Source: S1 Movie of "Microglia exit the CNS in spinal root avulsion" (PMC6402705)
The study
The authors use a laser to injure the spinal sensory root of living, anaesthetised zebrafish larvae, as a model of obstetrical brachial plexus injury (root avulsion at birth), and film how phagocytic cells, microglia and macrophages, behave afterwards.

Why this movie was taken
It is part of the basic description of the injury method. The larva is Tg(ngn1:gfp), filmed from 4 days post fertilization; GFP (green) labels dorsal root ganglion (DRG) sensory neurons, which send a central projection into the spinal cord and a peripheral projection outward. A pulsed 532 nm laser is aimed at a roughly 4 µm region of the central projection. Larvae were mounted on their side and imaged by spinning disk confocal. Single panel, green channel only, with no printed clock, scale bar or labels. The frame interval, total duration, moment of the laser pulses and whether frames are projections are not stated for this movie.

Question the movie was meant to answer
What happens to the targeted central projection, and to the rest of the labelled neurons nearby, when the laser is fired at it?

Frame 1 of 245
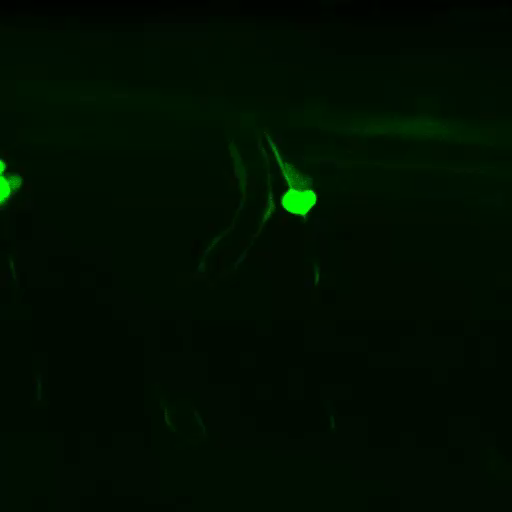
The dorsal root ganglion (DRG) is a small cluster of sensory neurons beside the spinal cord, one per side in each body segment. Each neuron is pseudounipolar or bipolar: its peripheral axon gathers touch and other somatic signals from skin and muscle, and its central axon carries them through the dorsal root entry zone into the cord. The soma supplies both branches with protein and organelles, so cutting the central one should disconnect the ganglion from the cord and strand the distal segment.

Here the root looks intact. The central projection runs unbroken from the GFP-filled ganglion dorsally toward the cord, fading at its tip, probably where it enters the cord or leaves the focal plane. A dimmer patch against the ganglion is probably a weaker-expressing or out-of-focus neuron. Short ventral stretches of signal fit a peripheral axon weaving through focus, and a neighbouring ganglion one segment away offers an uninjured comparison. The faint longitudinal band is probably sensory axon tracts within the cord. I cannot identify the paired wavy strands beside the root: they may be other sensory axons or autofluorescent tissue.

The laser targets about 4 µm of this projection, testing whether damage stays there or spreads to the somata, peripheral axon and neighbours. No break is visible yet.

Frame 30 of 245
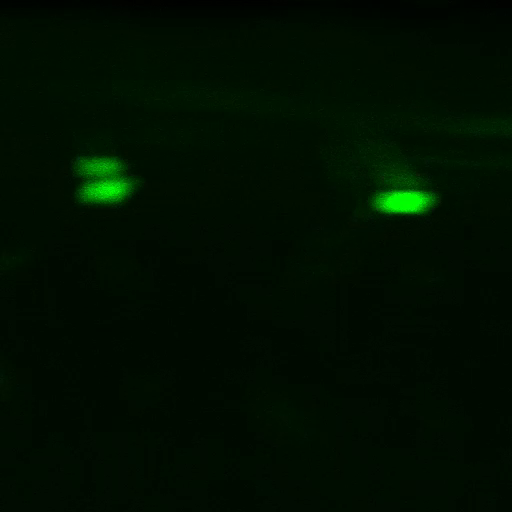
The sensory root is still intact, but the first part of this interval says little about its stability. Up to about frame 25 successive pictures are almost identical, even in their noise, so they are probably a held or heavily compressed image and not an independent record of a steady neuron. The firmer evidence comes when the view slides along the body axis and pauses around frame 28: the central projection still runs unbroken from ganglion toward the cord, with no beading, retraction or gap, and the somata keep their shape and GFP content.

In the current frame the thin axons seem to vanish, but this is not evidence of axotomy. Both ganglia have shifted the same distance along the body axis, keeping their spacing, and both somata are smeared in that direction. The field was moving during the exposure, probably because the operator was repositioning the larva to aim the laser. A muscle twitch is less likely, since it would probably bend the trunk rather than slide two segments rigidly. Motion spreads the little GFP in a thin axon below detection, while the GFP-filled somata stay visible. The neighbouring ganglion is now fully in view, showing at least two labelled cell bodies or groups.

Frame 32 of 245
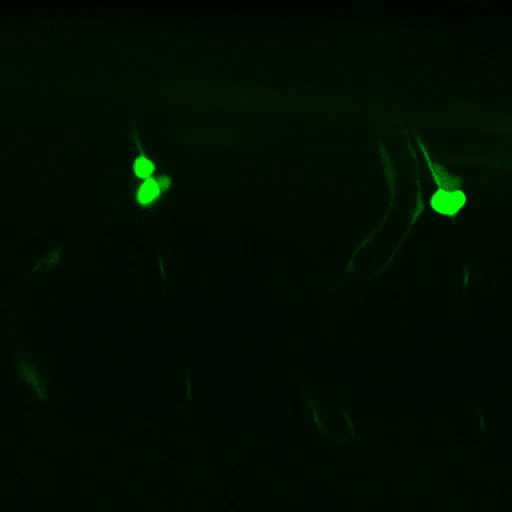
The sensory root is still uncut. Once the larva settles, the central projection reappears within two frames, running unbroken from the bright soma past the dimmer cell and dorsally toward the cord, with no gap, swelling or retraction bulb. A severed axon could not rejoin and refill with GFP that quickly, so this confirms that the earlier loss of signal was motion blur and not axotomy.

The neighbouring ganglion now resolves into two strongly labelled neurons and a dimmer third, probably reflecting different transgene expression or depth. Its own thin central projection leaves dorsally, making it a useful uninjured control in the next segment. Short ventral stretches in line with both ganglia also return, consistent with peripheral axons passing through focus. The paired wavy strands come back with the same course, so they are fixed tissue structures, though their identity remains open.

The repositioning has therefore left the neurons visibly unharmed, and this is the baseline for the laser injury.

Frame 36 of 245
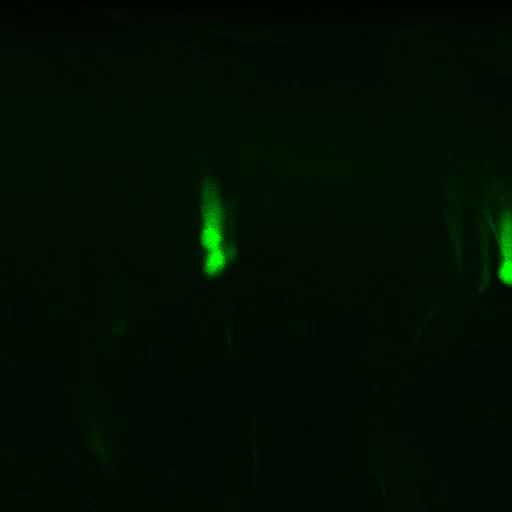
Neither ganglion shows injury yet; the larva is being repositioned again, first along the body axis and now dorsoventrally. Between the two moves the tissue held still, and both ganglia kept their central projections. The three-neuron ganglion still had two strongly labelled somata and a dimmer one, with a thin axon running dorsally and a short ventral stretch of probable peripheral axon below.

The broad streak now rising from its somata is motion blur, not a swollen root or GFP leaking from a ruptured cell: the neighbouring ganglion carries a matching streak, and the wavy strands are smeared and displaced the same way. Such separate, straight, rigid shifts support stage movement over a muscle twitch.

The three-neuron ganglion is being brought toward the centre while the other slides out of view, so it is probably the intended laser target. My earlier description of it as the uninjured control may therefore need reversing.

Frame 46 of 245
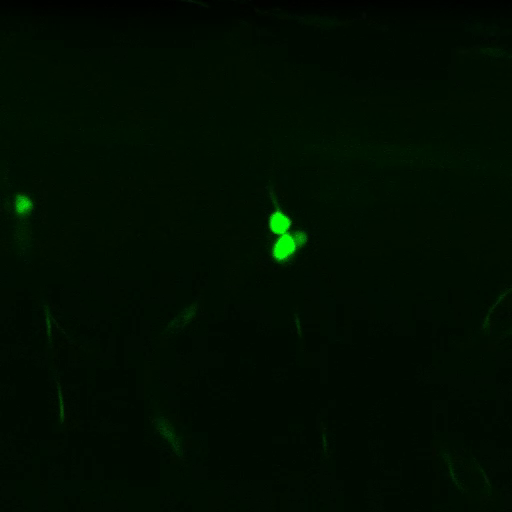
The three-neuron ganglion is still uninjured and now sits near the centre of the field, which strengthens the guess that its root is the laser target. After each move the same two strongly labelled somata and dimmer third reappear, with the thin central projection running from the uppermost cell toward the cord. The projection's dorsal fade is unchanged, so it probably marks the axon leaving the focal plane or GFP too sparse to detect, not a break.

The original ganglion has left the field, and another enters on the opposite side with one clear soma. Beneath it, two aligned stretches of probable peripheral axon, with a faint side branch, offer a possible uninjured comparison.

The curved strands recur between ganglia with a similar chevron-like bend. That segmental repeat suggests sensory axons or other tissue following the muscle segment boundaries, though GFP alone cannot settle this.

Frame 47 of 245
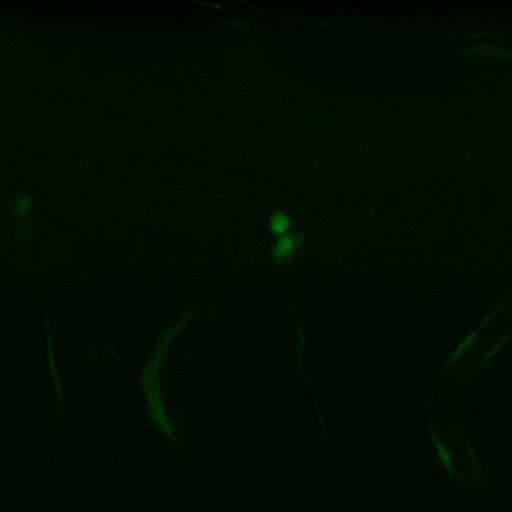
The DRG neurons show no sign of injury; the focal plane has most likely moved, probably laterally toward the skin, with an accompanying drop in exposure or excitation also possible. Both ganglia fade together without shifting. The central trio softens but keeps its arrangement, whereas a laser hit on one root would not dim a ganglion a segment away. The central projection is no longer visible, but its loss alongside the somata fits defocus better than axotomy, so its continuity cannot be judged here.

Meanwhile, the ventral processes appear over longer lengths. Two stretches below the trio now nearly join into one course, strengthening the view that they are a single peripheral axon running through different depths.

The broad strand between ganglia resolves into one continuous arc, much thicker than these axons. This favours tissue along a muscle segment boundary, perhaps autofluorescent, over a single sensory axon.

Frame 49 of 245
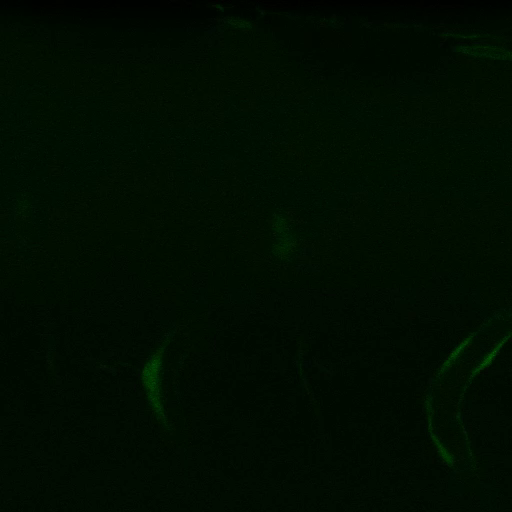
The DRG neurons still show no injury, because the focal plane is simply travelling further from them, probably laterally. The somata of both ganglia fade together to soft patches without shifting, while strands at the muscle segment boundary become sharper and more continuous. This makes the drop in exposure or excitation I allowed for earlier an unlikely main cause. The central projection stays out of focus, so its continuity cannot be judged.

The two stretches of process below the trio now join into one thin, gently bending line, as expected of a single peripheral axon descending obliquely through depth. The neighbouring ganglion's process fades as the plane leaves it, which is not degeneration.

The thick arc shrinks to a tapered wedge with a faint parallel partner, while the next boundary shows two matching bent lines. These depth-dependent profiles fit optical slices through folded or sheet-like boundary tissue, probably myoseptal, better than a pair of axons.

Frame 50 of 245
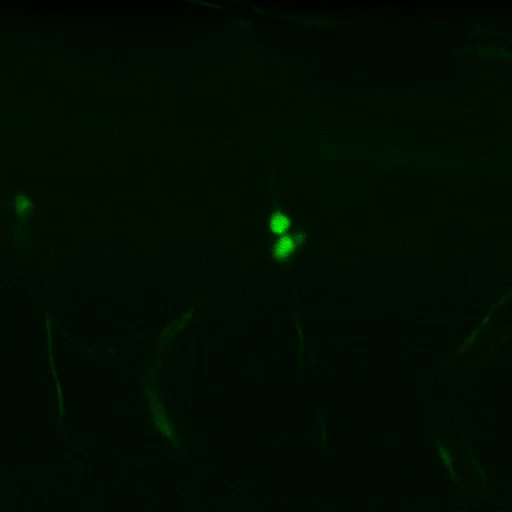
The DRG neurons come through the focal excursion unharmed. Within one frame the central trio returns as two compact, GFP-filled somata and a dimmer third in the same arrangement, and the neighbouring soma recovers with it. Neurons could not lose and remake that much GFP so quickly, so this supports the earlier reading of defocus, with the plane now back at ganglion depth. The central projection is again faintly traceable dorsally from the uppermost soma. Its proximal part is therefore still present, but it is too dim to judge its continuity as far as the cord. A faint longitudinal band also returns dorsally, fitting sensory tracts deeper in the cord.

The trio's peripheral axon splits again into two aligned stretches while its neighbour's shows as one long line. This reverses the previous view, so the gap reflects each axon's path through depth, not fragmentation. The boundary tissue also changes profile with focus, as a folded sheet would. No laser damage is visible yet.

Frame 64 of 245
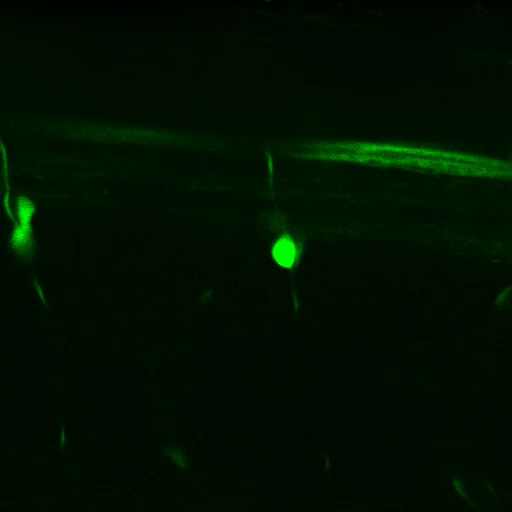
The targeted root is still uninjured, and the focal plane has moved deeper, toward the cord, bringing its central connection into view. The largest DRG neuron tapers dorsally into an axon that, early in this interval, could be followed past the upper soma toward the cord. This corrects my earlier note that the axon arose from the uppermost cell. A ventral process leaves the same soma, fitting a bipolar sensory neuron.

The upper soma and the axon stretch beside it are now faint, but they dimmed, returned and dimmed again as focus shifted, so this is neither cell loss nor axotomy. The neighbouring ganglion keeps its own central axon.

The dorsal band now resolves into parallel fibres, strengthening its reading as a sensory tract. DRG central axons probably join it, perhaps alongside Rohon-Beard axons, which ngn1 reporters also label in other work. The tract's dark stretch near the root's tip was there as the tract came into view, so it probably reflects depth. The operator is probably focusing on the entry zone to aim.

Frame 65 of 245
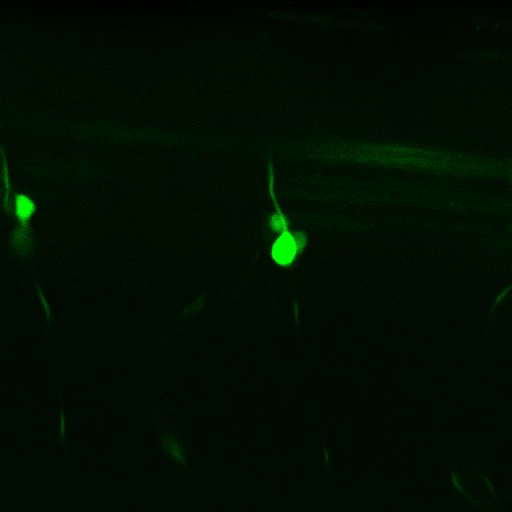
The targeted sensory root is continuous and uninjured: the largest DRG neuron tapers into a central axon that runs unbroken past the upper soma and on toward the cord. The stretch that was faint one frame ago is filled with GFP again, and all three somata are visible. An axon could not regrow or refill that fast, so this confirms that the dimming was focal.

The sensory tract blurs as the ganglion sharpens, so the plane has moved back out, probably laterally. Tract and ganglion lie at different depths, and the root must slope medially to link them. Its tip still fades short of the tract, so the entry point itself is not resolved here.

In the neighbouring ganglion, the upper soma stays bright while the lower one softens along with the axon segment leading to it. That pairing suggests the axon arises from the lower, deeper neuron. No laser damage is visible, and this view gives a clear baseline for a cut.

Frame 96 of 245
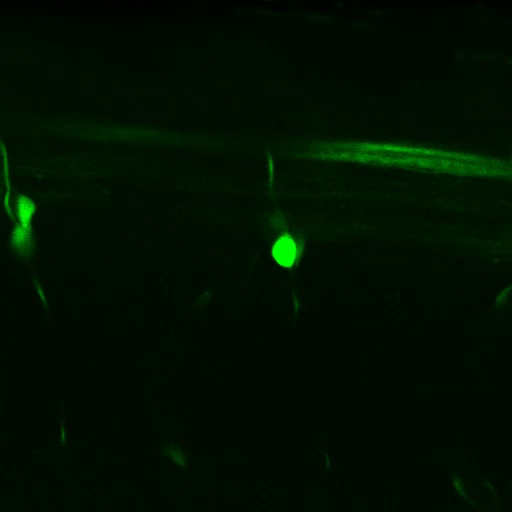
The targeted root is still uninjured, and focus has settled deep, near where the sensory axons should join the cord. As the plane swept outward and back in, the upper soma was brightest when the tract vanished, then dimmed as the tract's parallel fibres sharpened. The upper neuron therefore lies most superficially, the largest neuron deeper, and the distal root closer to the tract, which supports the medially sloping path inferred earlier.

The central axon is now crisp close to the tract but faint beside the upper soma. This resembles the earlier deep view and arises with the focus change, so it reflects depth and not axotomy. The tip reaches the tract's level, though their junction remains unresolved.

In the neighbouring ganglion, the lower soma brightens and the central axon can be followed down toward it, strengthening that neuron as its source. The steady final view, without swelling or retraction, probably means the operator is holding focus to aim at the distal root.

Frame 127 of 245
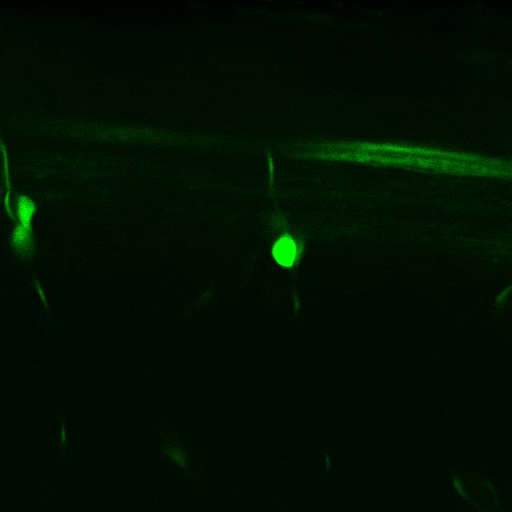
The targeted sensory root does not visibly change over this interval. Its distal stretch near the tract stays thin and smooth, with no gap, swelling or retraction bulb, and the largest soma stays full of GFP. The peripheral axon segment, the neighbouring ganglion and the tract fibres also hold their shape and position, with only small flickers in brightness.

This stillness tells us the larva is well immobilised and the focus is fixed, so a new break in the distal axon from here could not easily be blamed on movement or defocus. It also shows that imaging alone is not visibly bleaching or damaging these neurons. The faint stretch beside the upper soma is equally constant, which fits an axon passing out of the focal plane better than one degenerating. The operator is probably still aligning the laser; if any pulse has been fired, it has left no detectable injury.

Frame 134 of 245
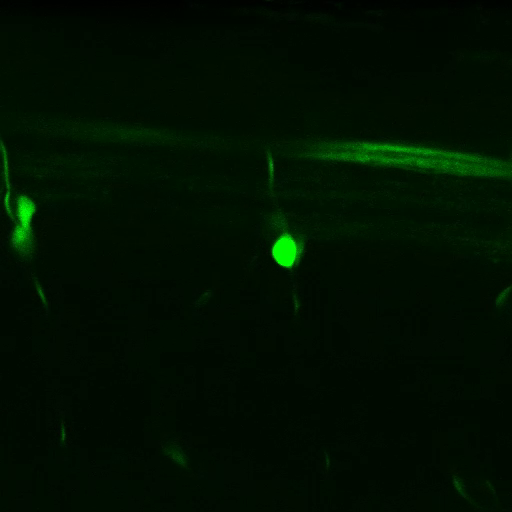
The sensory root shows no visible change over these few frames, so the uninjured baseline simply extends. The distal central axon keeps its smooth, thin course up to the level of the tract, the largest soma holds its GFP and rounded shape, and the peripheral axon segment below it stays in place. The neighbouring ganglion, with its own central axon, and the tract fibres are equally steady; the slight softening of fine texture in the tract is no larger than the flicker between neighbouring frames and does not suggest fibre damage.

A cut through this axon would be expected to leave a gap or a local loss of GFP at the target, and a ruptured soma would lose its GFP; neither is seen. Either the laser has not yet fired or any pulse so far has fallen below the threshold for visible damage, and these frames cannot separate the two.

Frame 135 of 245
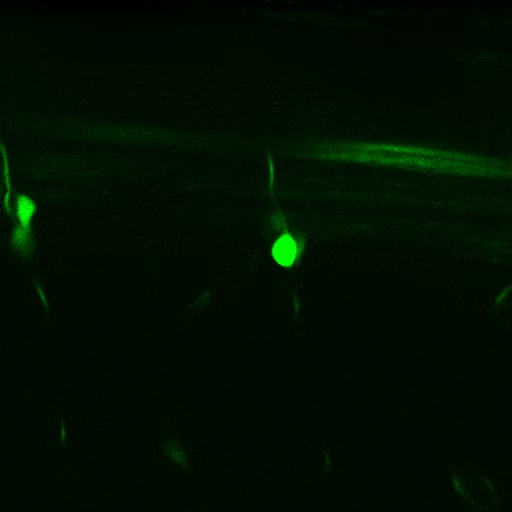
The targeted root is still uninjured, and the focal plane has stepped slightly outward, away from the cord. The central axon can now be followed more clearly from the largest soma, past the upper neuron, to its distal stretch. The faint segment noted during the long steady view was therefore intact axon lying just above the plane, not an early lesion.

The tract's parallel fibres dim slightly as the upper neuron beside the axon strengthens. In the neighbouring ganglion, the lower soma and the axon segment nearest it soften while the upper soma stays bright. A laser hit on one root would not produce this depth-ordered change in two segments at once, and it repeats the layering inferred from earlier sweeps: superficial upper neurons, deeper lower ones and a deeper tract.

The operator is probably making a fine focus adjustment to centre the target. No gap, swelling or loss of GFP marks a laser pulse.

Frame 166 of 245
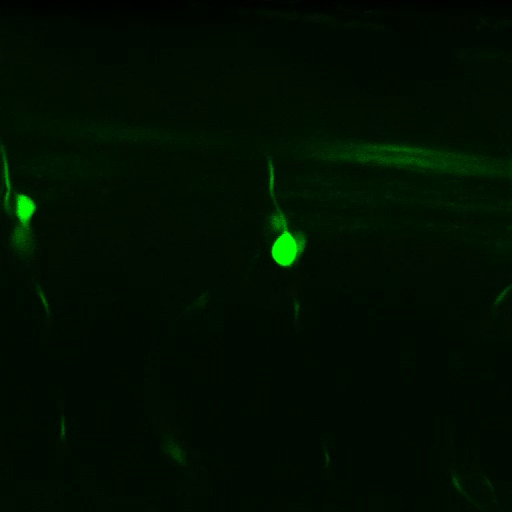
The targeted sensory root is still intact, and its central axon now shows as one smooth process from the largest DRG neuron, past the upper soma, to its distal stretch. The segment beside the upper soma, the weakest part before, is now well filled with GFP, making this one of the best views yet for recognising a cut.

The focal plane caused this change. It drifted outward, then settled partly back: the tract faded and partly recovered, while the upper soma and the dim neuron beside the largest one brightened and then softened. Because the tract's signal recovers, its fading is not fibre loss or bleaching. The axon's tip fades slightly earlier than before, as expected if its most medial part slopes below this plane.

The largest soma, peripheral axon segment and neighbouring ganglion stay in place without swelling or GFP loss. The operator is probably centring focus on the axon, and no laser damage is detectable.

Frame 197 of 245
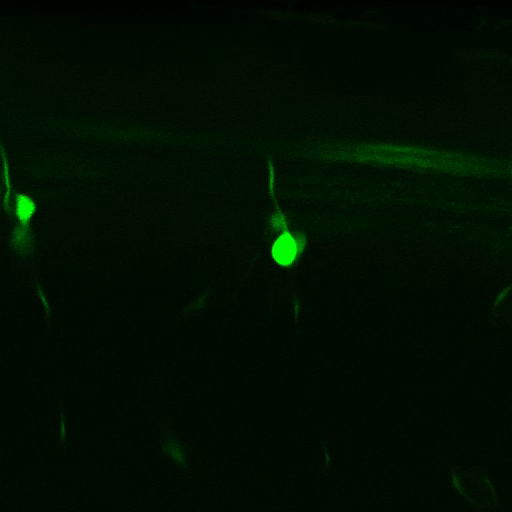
The targeted sensory root shows no visible change, and focus now holds steady with the whole visible central projection in view. The axon stays smooth and GFP-filled from the largest DRG neuron, past the upper soma, to its distal tip, with no gap, swelling or retraction. The largest soma, its two dimmer companions, the peripheral axon segment, the neighbouring ganglion and the tract fibres all keep their shape and place, varying only by flicker.

This baseline is more useful than the earlier deep one, because the stretch beside the upper soma is now in focus too. A break anywhere along this visible axon would be hard to blame on depth or movement, and the steady somata and neighbouring root would show whether damage spreads. The most medial stretch, where the axon should enter the cord, remains unresolved. Probably the laser is still being aligned; if any pulse has been fired, it has left no detectable injury.

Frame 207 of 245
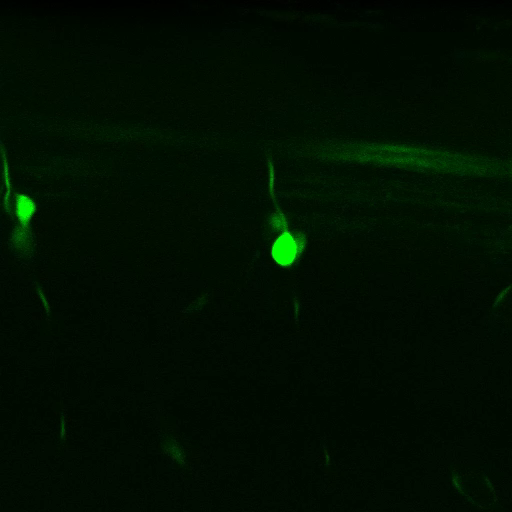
The targeted sensory root stays intact, with no visible change over these ten frames. Its central axon still runs smooth and GFP-filled from the largest DRG neuron, past the upper soma, to the same dorsal tip, without a gap, bead or retraction bulb. The three somata, the peripheral axon segment, the neighbouring ganglion with its own central axon, and the tract fibres all keep their shape and place. Faint differences in the tract and the weak longitudinal fibres beside it are no larger than flicker.

Because focus and position are also unchanged, this extends the baseline right along the visible axon. A continuous GFP-filled axon shows that its cytoplasm has not been visibly interrupted, although GFP alone could miss subtler damage to membrane or cytoskeleton. Either the laser has not yet fired, or any pulse so far has been too weak or off target to break the axon.

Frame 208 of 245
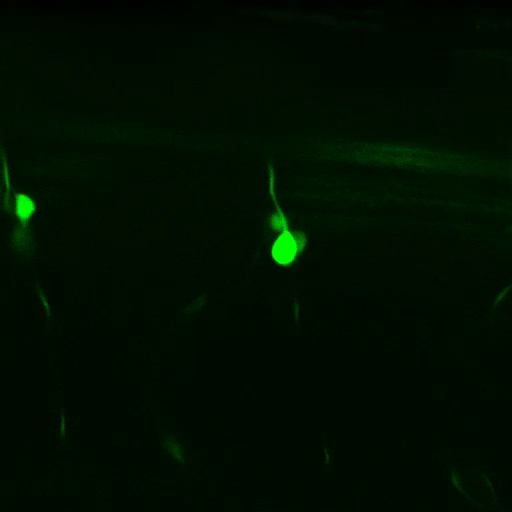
The targeted sensory root is still continuous, and the focal plane has most likely stepped outward again, away from the cord. The tract's parallel fibres dim and blur, while the upper soma and the dim neuron beside the largest one strengthen slightly. In the neighbouring ganglion, the axon segment near the lower soma softens. This is the same depth order seen in earlier sweeps, and it spans two segments at once, which a pulse confined to about 4 µm of one root would not produce.

The central axon's dorsal tip now fades slightly sooner. Retraction from a distal cut could also shorten it, but the simultaneous loss of tract signal fits the most medial, sloping stretch leaving focus better, and no retraction bulb or gap appears. The rest of the axon stays smooth and GFP-filled down to the largest soma, which keeps its shape, as does the peripheral axon segment. No laser injury is detectable.

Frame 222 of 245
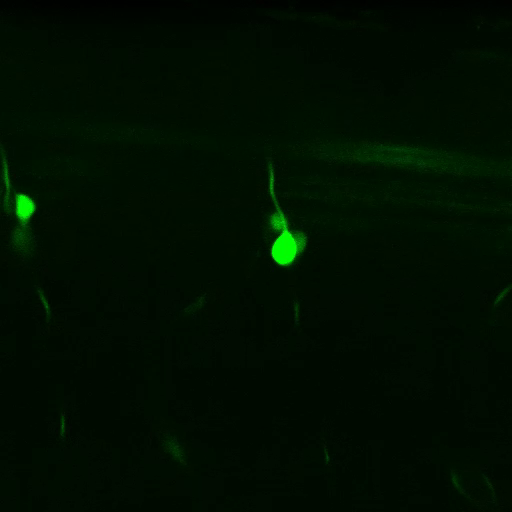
The targeted sensory root shows no visible change over these fourteen frames. The central axon stays smooth and GFP-filled from the largest DRG neuron, past the upper soma, to a dorsal tip that fades at the same level throughout. That fixed tip weakens the retraction alternative raised in the last note: a freshly cut axon would probably keep drawing back or swell at its end, whereas an axon sloping medially out of a steady focal plane would fade at a constant point, as seen here.

The three somata, the peripheral axon segment, the neighbouring ganglion and the tract keep their shape and place, with only flicker in brightness. The neurons therefore appear stable under continued imaging. Either the laser has not yet fired, or any pulse so far has failed to interrupt the GFP-filled axon visibly.

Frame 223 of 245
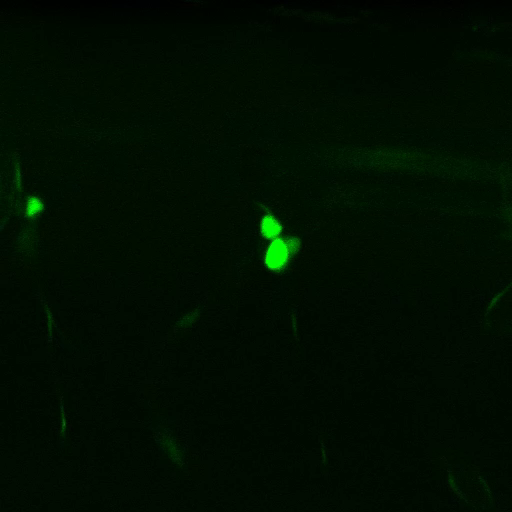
The targeted root has probably just been hit by the laser. Its central projection, smooth and continuous one frame ago, is now a short stub tilted toward the neighbouring ganglion just past the upper soma, with no GFP above background along its former distal course.

The view has also become shallower, since the superficial upper soma brightens as the tract blurs. Defocus alone explains the loss poorly, though: when earlier focus sweeps dimmed the tract this much, the targeted axon still ran well beyond the upper soma, and the neighbour's central axon remains clear here. A tilt confined to this root is still possible.

The sensory tract changes locally too. Its stretch between the targeted root and the neighbour's segment kept about half to two thirds of the signal farther along at earlier depths, but now keeps about one seventh. Damage may therefore reach fibres near the entry zone, or that stretch may have been bent out of focus.

The two ganglia move toward each other by about 7% of their spacing while ventral tissue barely shifts, unlike the rigid stage moves. This probably reflects a muscle twitch, or a mechanical shock from the pulse, perhaps through a collapsing cavitation bubble. All three somata and the peripheral axon segment retain GFP, so no cell body has visibly ruptured.

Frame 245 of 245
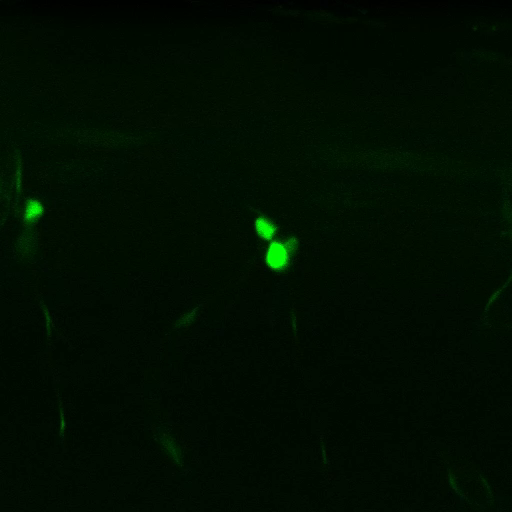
The targeted root stays severed, as far as this view can show: no continuous central projection returns over these frames. The neighbour's central axon remains visible, and at similar tract levels before the hit the targeted axon was readily seen, so a local cut explains the loss better than defocus.

The tissue does not recover. After a slight rebound in one frame, the two ganglia stay about as close together as at the hit. The upper soma keeps creeping toward the neighbour and tilting while the largest soma holds its place along the body axis, and the stub leans and fades with it. A brief twitch would probably have relaxed; lost axonal tension, swelling or sustained muscle contraction could hold this shape.

The tract stretch between the targeted root and the neighbour's segment stays nearly empty although the tract nearer the neighbour brightens, so fibres near the entry zone may be injured too, or bent out of focus. The distal axon's fate is unresolved. In other zebrafish axons, a severed segment persists for hours before fragmenting (PMC3780720), so its immediate loss suggests destruction, bleaching, GFP leakage or displacement.

All three somata keep most of their GFP, but they dim more than the neighbour, through focal drift or perhaps leakage from the cut. The peripheral axon segment persists. Later degeneration and phagocyte responses lie outside this movie.

